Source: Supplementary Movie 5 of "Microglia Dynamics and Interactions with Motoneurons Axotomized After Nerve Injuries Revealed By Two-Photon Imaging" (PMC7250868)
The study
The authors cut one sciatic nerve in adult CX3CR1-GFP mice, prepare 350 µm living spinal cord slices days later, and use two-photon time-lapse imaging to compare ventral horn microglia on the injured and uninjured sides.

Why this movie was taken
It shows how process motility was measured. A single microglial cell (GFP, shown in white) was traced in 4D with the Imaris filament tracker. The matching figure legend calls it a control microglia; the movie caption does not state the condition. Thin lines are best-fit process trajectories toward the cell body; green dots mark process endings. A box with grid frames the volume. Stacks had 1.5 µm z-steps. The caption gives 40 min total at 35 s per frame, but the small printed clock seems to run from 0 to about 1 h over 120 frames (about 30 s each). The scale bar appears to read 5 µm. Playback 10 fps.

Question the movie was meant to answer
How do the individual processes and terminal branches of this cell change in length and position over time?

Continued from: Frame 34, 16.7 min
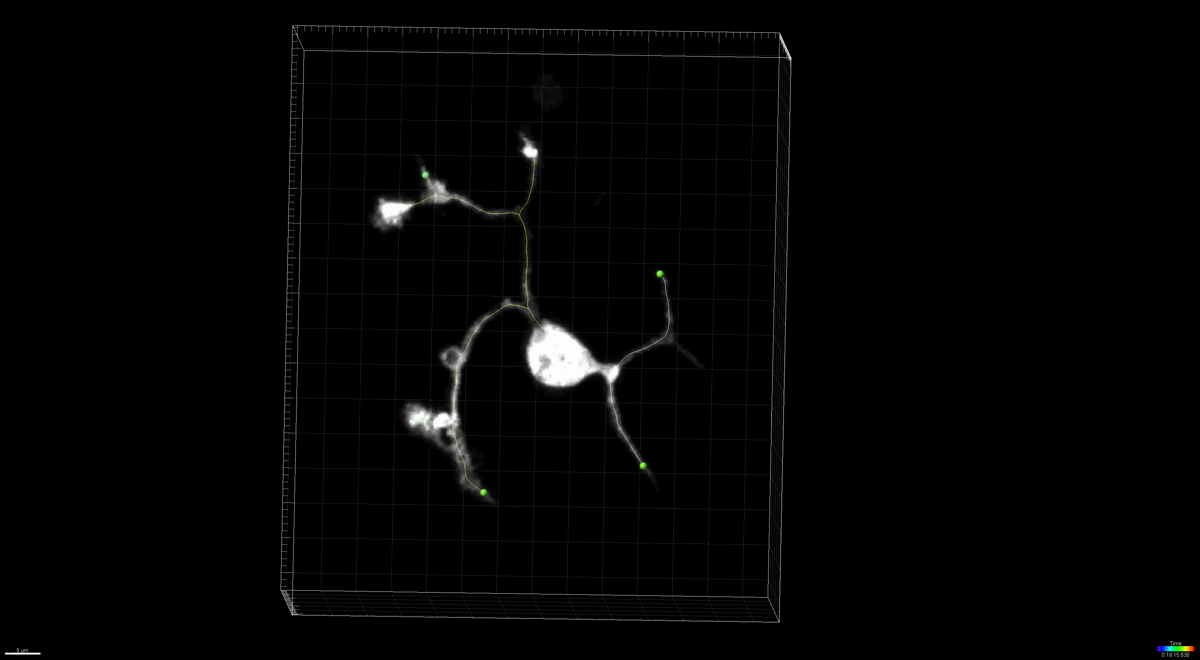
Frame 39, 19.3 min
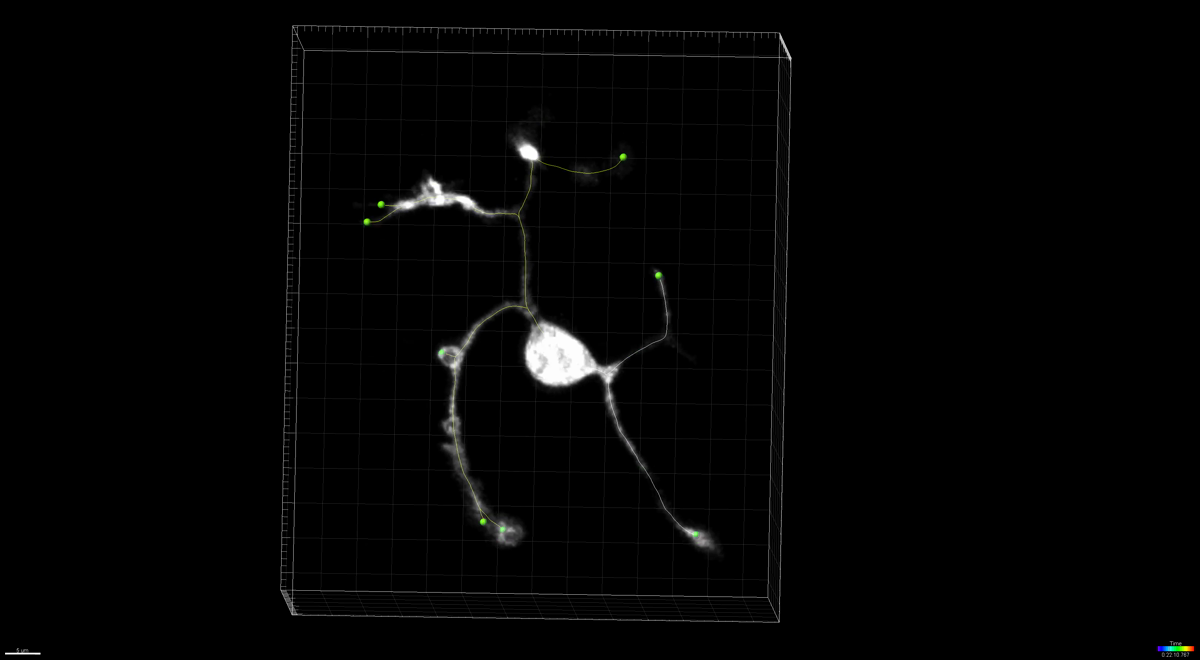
The microglial cell withdraws one tip of its arched process as it extends the sister tip. The fork's lobed tuft thins to a spindle and is gone by the end, while the process below, after slight early shortening, advances about 6 µm to a ring-shaped tuft. Actin disassembly in the tuft probably freed cytoplasm and membrane for its sister, though the source is not traced. Two small rings remain along the shaft, so these loops outlast the tip beside them.

On the long branch, the head spreads and splits, then volume moves inward to the old node during the last minute. This repeats the backflow that preceded the earlier withdrawal, although the tip has not clearly retracted.

Opposite, the lower arm returns in one step with a bright head, confirming that its recent disappearance was loss of detection. That head then thins in place as the shaft fills. Near the paired tip, a nearby spot brightens briefly, but no GFP shaft joins it, so the new traces there are insecure.

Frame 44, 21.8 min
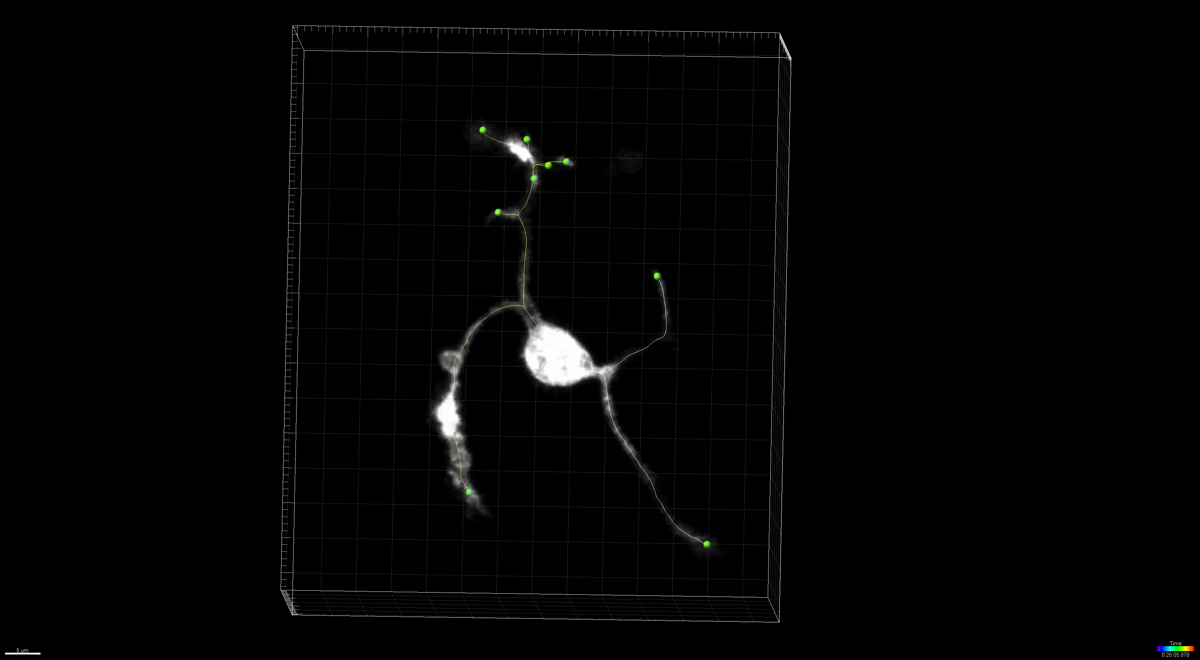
The microglial cell collapses its longest branch while a second tip starts to withdraw by the same sequence. The volume that had moved back to the branch's node now runs inward with the tip, cutting the traced branch from about 22 to 3 µm in three frame steps, roughly 10 µm/min, the fastest sustained change so far. A faint thread briefly remains ahead of the withdrawing mass, so this looks like true retraction. Actin disassembly with actomyosin contraction could explain it.

As the branch shortens, the paired tip spreads fine projections, then elongates away from its base. It may receive returned cytoplasm, but that transfer is not traced. The remote spot stays unconnected.

On the arched process, the shaft swells at the old fork and engulfs the lower ring's outline, while the tip holds until the last step, then pulls back 6–9 µm. Backflow thus again precedes retraction. The side branch's ring persists.

Opposite, both arms hold their reach; the lower head only fluctuates in brightness.

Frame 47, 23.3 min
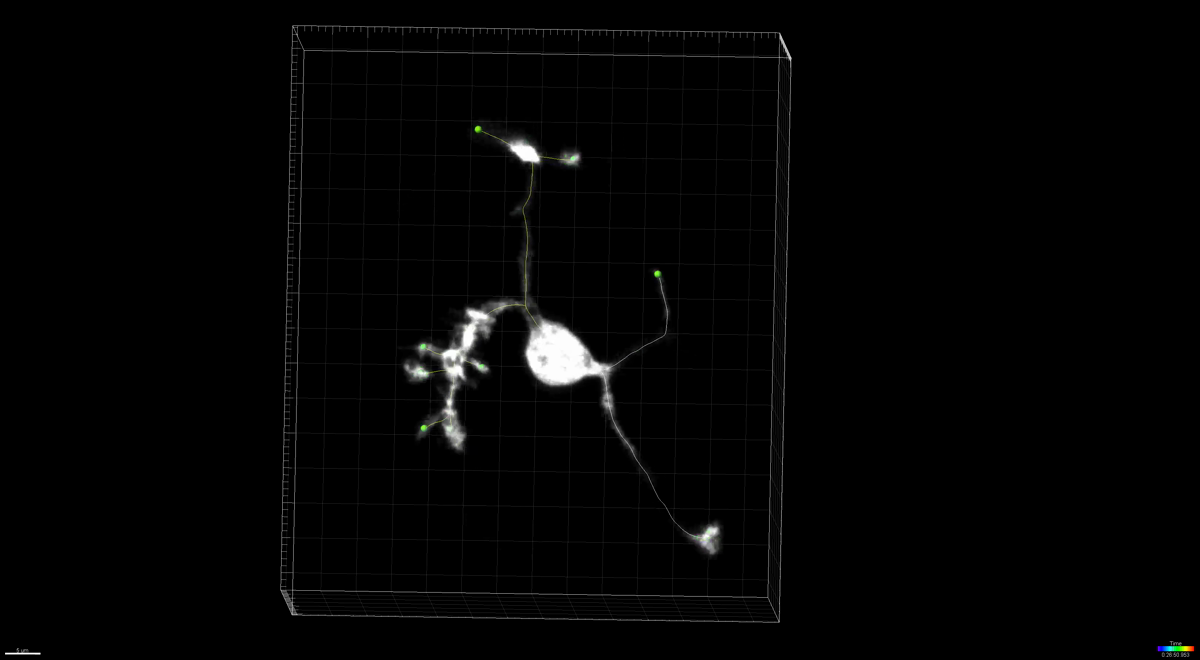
The microglial cell now withdraws its arched process while breaking it into many small branches. The bright swelling moves about 7 µm toward the soma in the first step, then spreads up the shaft toward the arch, as the tip retreats another 9 µm or so in 1 min 45 s by the clock. Short lobes and spikes sprout beside this moving volume. The first pair shrinks within a step and others appear nearer the soma, so retraction probably frees membrane and cytoplasm that local actin assembly reuses.

The bright mass covers or fills the side branch's ring for about a minute. A hollow then reappears in the new node, within 1 µm of where the ring had stood, so the loop or its contents may survive while the process around it is rebuilt. On the other primary process, the collapsed branch's stub shrinks to a bump, completing its withdrawal, while the paired tip holds its reach.

Opposite, the lower arm's tip balloons into a lobed tuft about 4 µm across in the last step. The upper arm does not brighten, favouring local filling over a depth shift.

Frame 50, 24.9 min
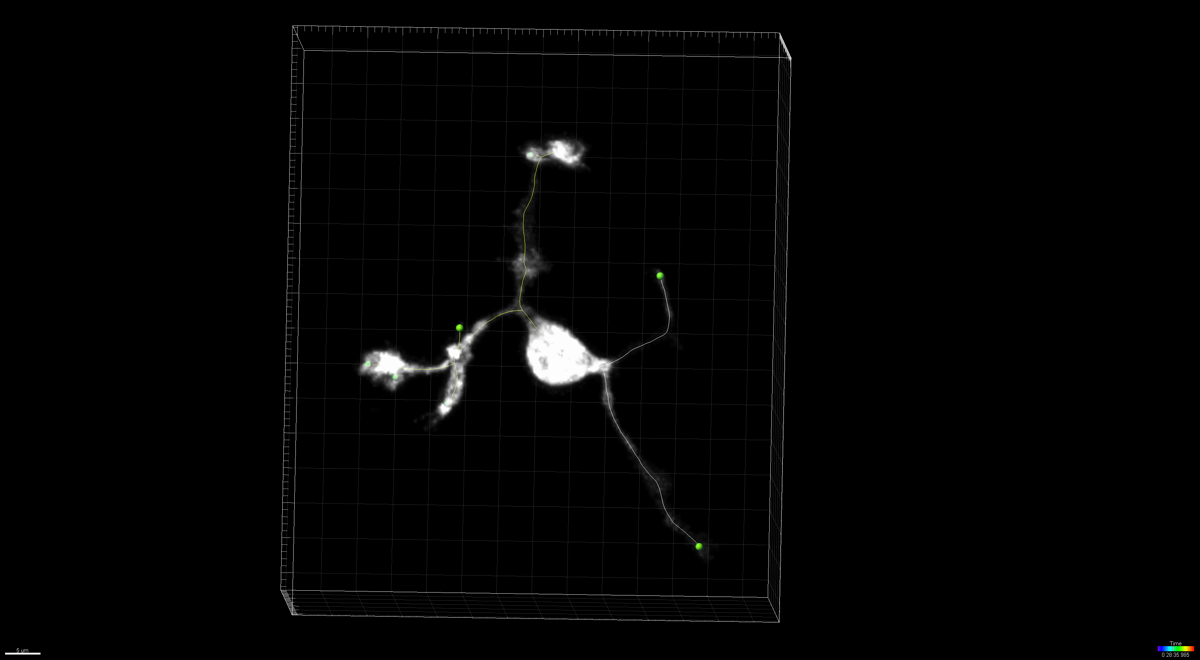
The microglial cell stops withdrawing its arched process and resolves the cluster of sprouts into two main branches, with the soma fixed. One sprout reaches toward the soma to roughly 6 µm in the first step, then thins and vanishes; another beside the node also disappears, leaving mainly its trace. The outward branch instead advances about 6 µm in 1 min 45 s, near 3–4 µm/min, and swells at its head. It probably reuses cytoplasm and membrane from the failed sprouts, while actin assembly there outlasts theirs. The remaining lower branch shortens by several micrometres. The node's hollow narrows to a poorly resolved gap in the bright mass, which leaves the fate of the ring open.

At the paired tip, volume shifts between sister lobes: the dominant one shrinks as its partner swells into a ring, then a ragged tuft. A faint ruffled swelling appears nearer the soma on that shaft, possibly early backflow.

Opposite, the lower tuft advances about 3 µm, stretches and fades as a faint shaft swelling appears. The upper arm stays steady, so redistribution is plausible, though loss of that tip from the sampled depth remains possible.

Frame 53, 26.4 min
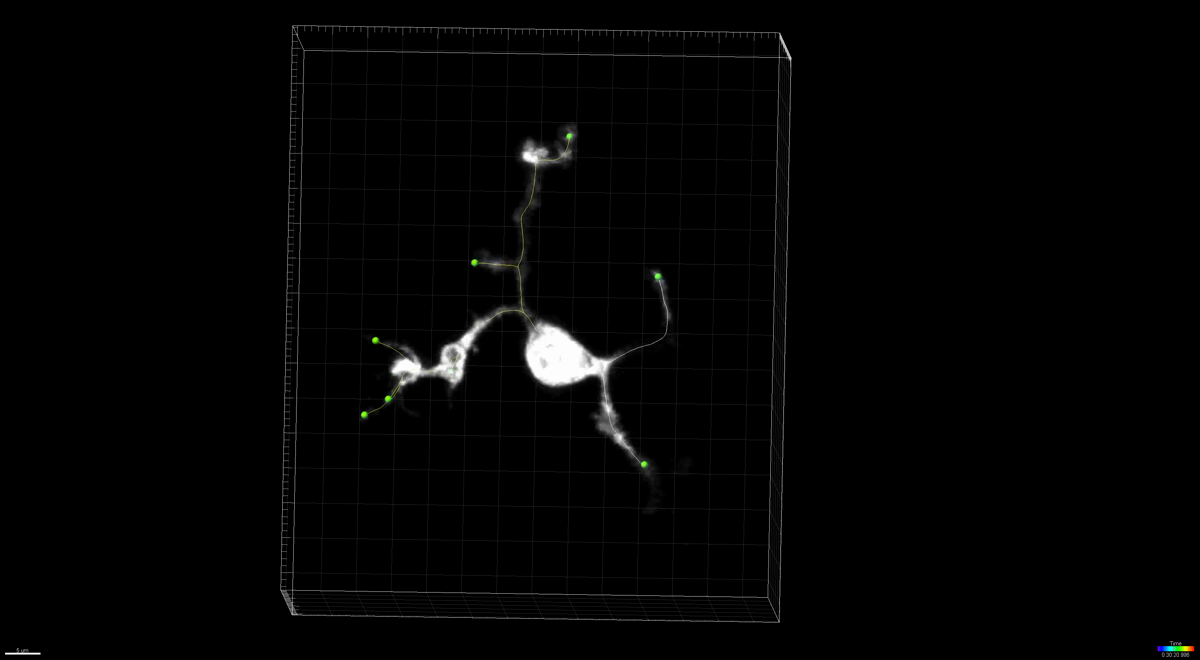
The microglial cell now withdraws the lower arm opposite the arch, by the backflow-then-retraction sequence seen on its longest branch. A distal shaft swelling brightens first, and the tip then curls and pulls back as dense volume builds nearer the soma. The trace loses about 14 µm in 1 min 45 s, but faint GFP beyond its new end means it overstates the retraction. The upper arm stays steady, so a shift in sampled depth is unlikely.

The arched process also pulls in. Its outward head compacts about 3–4 µm back while thin projections fan out and turn over, and the lower branch shortens to a stub. A ring about 3 µm across is clear again in the node, within about 2 µm of where it stood before the process collapsed. It is probably the same structure, held to something in the tissue or enclosed in a part of the process that did not move, though its content is unseen.

On the paired tip's shaft, the swelling I read as possible backflow disperses as a faint side branch of about 6 µm grows out, probably by local actin protrusion. Farther out, the dominant lobe thins into a curled arm as its sister brightens.

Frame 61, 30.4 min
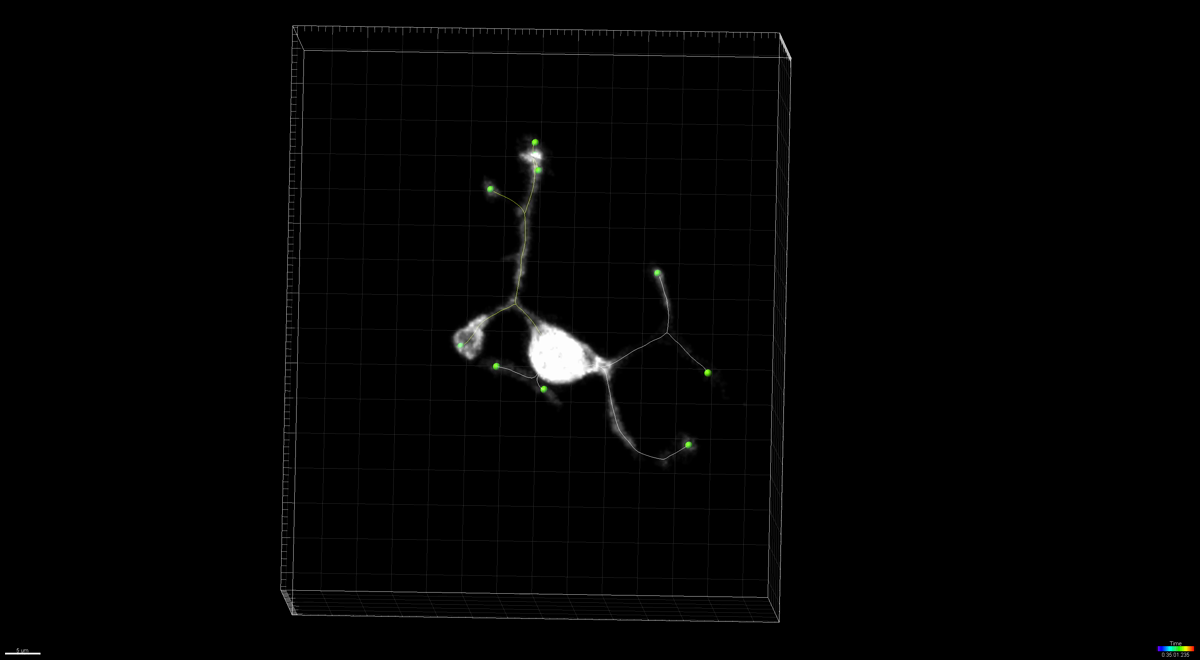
The microglial cell finishes collapsing the outer part of its arched process and starts new protrusions elsewhere. The outward head collapses into the ringed node within about two minutes. The ring itself hardly moves while this happens; only in the last minute or two does the remaining process shorten toward the arch, carrying the ring about 2 µm inward at its tip. A structure that first stays put and then travels with the process suggests an object held in place and then pulled in, possibly a phagosome, although a looped lamella or empty vacuole would look the same.

On the paired tip's process, the side branch swells, curls and breaks into ruffles that disappear as the shaft becomes smoother. A different branch of about 6 µm then emerges farther out, so protrusion shifts along a retained shaft. The curled terminal arm briefly lengthens, then folds into a compact tuft.

A faint process appears beside the soma and forks, perhaps a new sprout, although overlap in depth could mimic that origin.

Opposite, the lower arm's dense swelling disperses and a bent distal part is traced again, with its tip later brightening, so its withdrawal is only partial. The upper arm holds; its added trace has little GFP.

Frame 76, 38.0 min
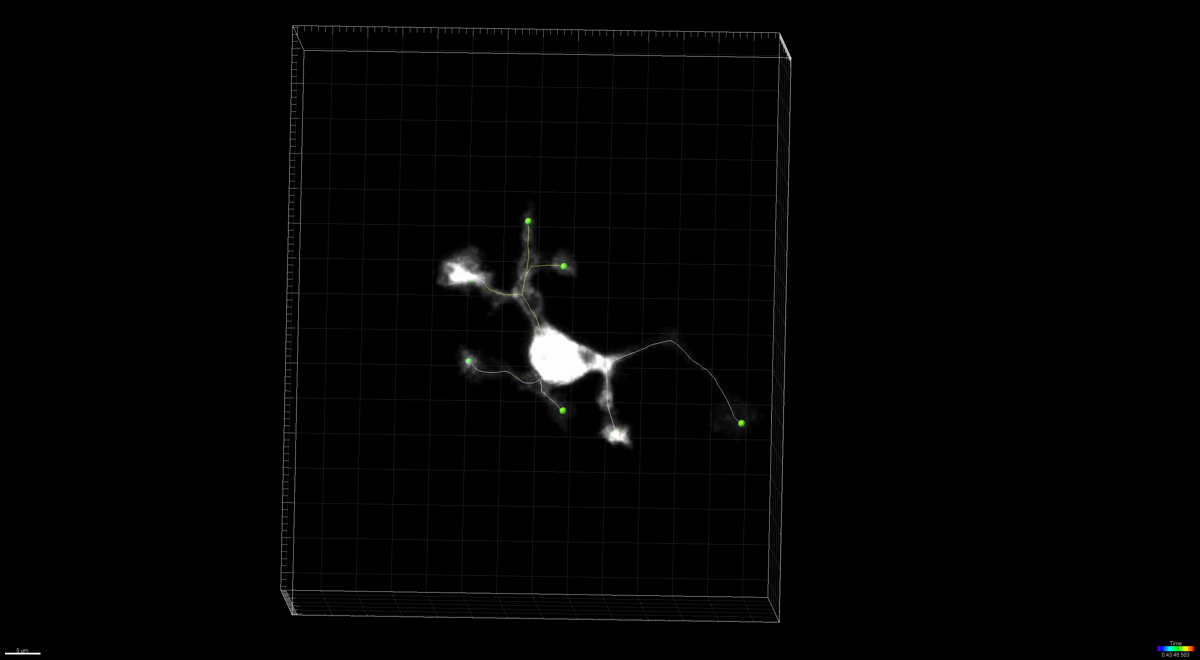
The microglial cell shrinks to its smallest arbor and then begins to rebuild nearer its fixed soma, over 8 min 45 s by the clock. In projection, the GFP area outside the soma falls from about 125 to 72 µm² in the first five minutes or so, then nearly doubles. The arched process finishes retracting by about the midpoint, carrying its ring roughly 9 µm more to the branch base, where it is lost among smaller loops; from this base a sprout then grows to about 10 µm and swells into a bright ragged head. The paired tip's process first loses its side branch and extends slightly. Its proximal shaft then fills diffusely, and the tip withdraws about 10 µm in the last 1 min 45 s while a short branch appears. Backflow again precedes retraction, and freed cytoplasm probably feeds the new growth, though no transfer is traced.

Opposite, the lower arm straightens, collapses to a bulbed stub, then regrows a few micrometres with a bright tuft. The upper arm vanishes after holding for minutes; a distant patch later traced to it has too little connecting GFP to prove regrowth. Where these arms leave the soma, a dim hollow about 2 µm across persists, possibly a vacuole.

The process beside the soma lengthens about 4 µm and persists, favouring a genuine sprout; its intermittently traced lower extension remains insecure.

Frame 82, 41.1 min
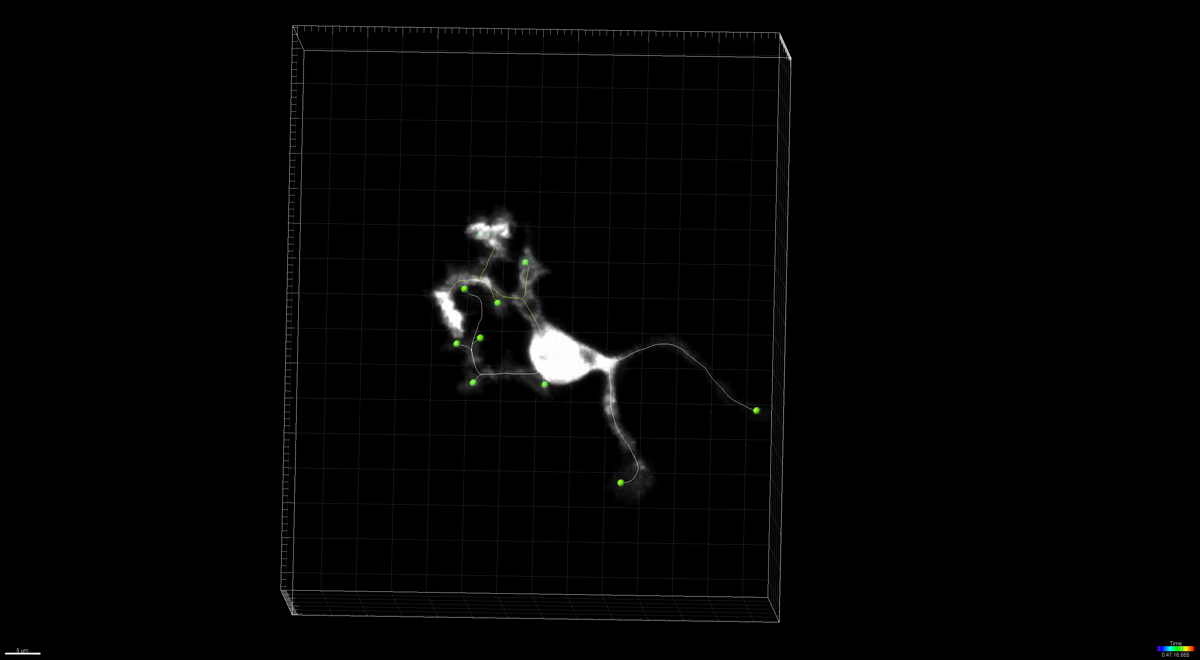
The microglial cell converts one bright sprout into two diverging branches while regrowing an arm on its other side, with the soma fixed. At the base of the former arched process, the sprout's head separates into two dense masses in the first step. The outer one curls and elongates toward the process beside the soma; the inner one pushes out a branch reaching about 7 µm by the end of this 3 min 30 s by the clock. The head's stored cytoplasm probably supplies both, with actin assembly at two sites. The neighbouring paired tip's process loses its side branch and shortens further, so its volume may also contribute.

Opposite, the lower arm repeats the tuft-to-stalk sequence, advancing about 6–7 µm in the first half, near 4 µm/min, then ending in a dim, diffuse tuft. Faint GFP along the upper arm's shaft modestly supports its continuity, though its distal patch fades.

The process beside the soma loses its lower extension. Traces linking it to the forked sprout cross mostly dark space and do not show fusion.

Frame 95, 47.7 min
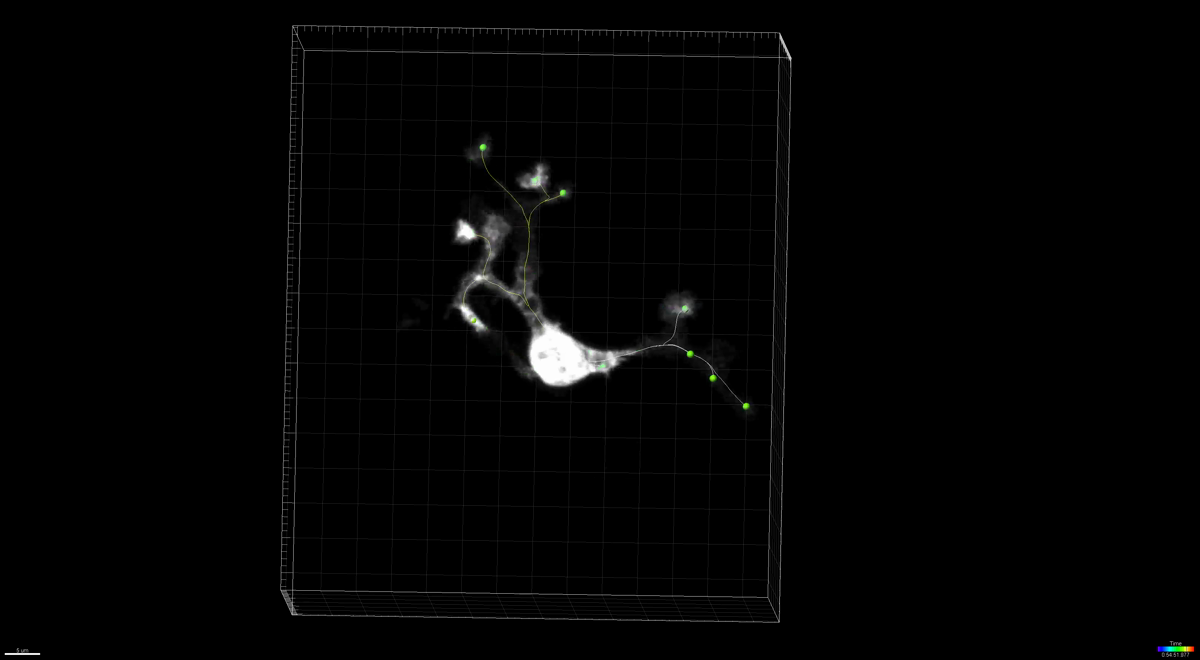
The microglial cell withdraws its lower arm while its sister arm branches and the paired tip's process regrows, with the soma fixed. The lower arm's shaft first thickens and its tip frays. The arm then loses about 10 µm in 1 min 45 s by the clock, passes through a bright stub and ends as a bump at its root. Filling of the shaft again precedes collapse, as expected if distal actin disassembles and cytoplasm flows inward. As the bump shrinks, the upper arm's shaft becomes clearer and a side branch ends in a tuft about 5 µm across. Freed volume may feed it, but no transfer is traced.

The paired tip's process extends about 10 µm and forks, though faint GFP leaves its outermost patch less securely connected. Of the forked sprout's branches, the outer compacts and thins into a hook, while the inner gathers a tuft that later splits.

The process beside the soma shrinks away. Its apparent meeting with the outer branch separates within about a minute, supporting overlap or brief touch over fusion.

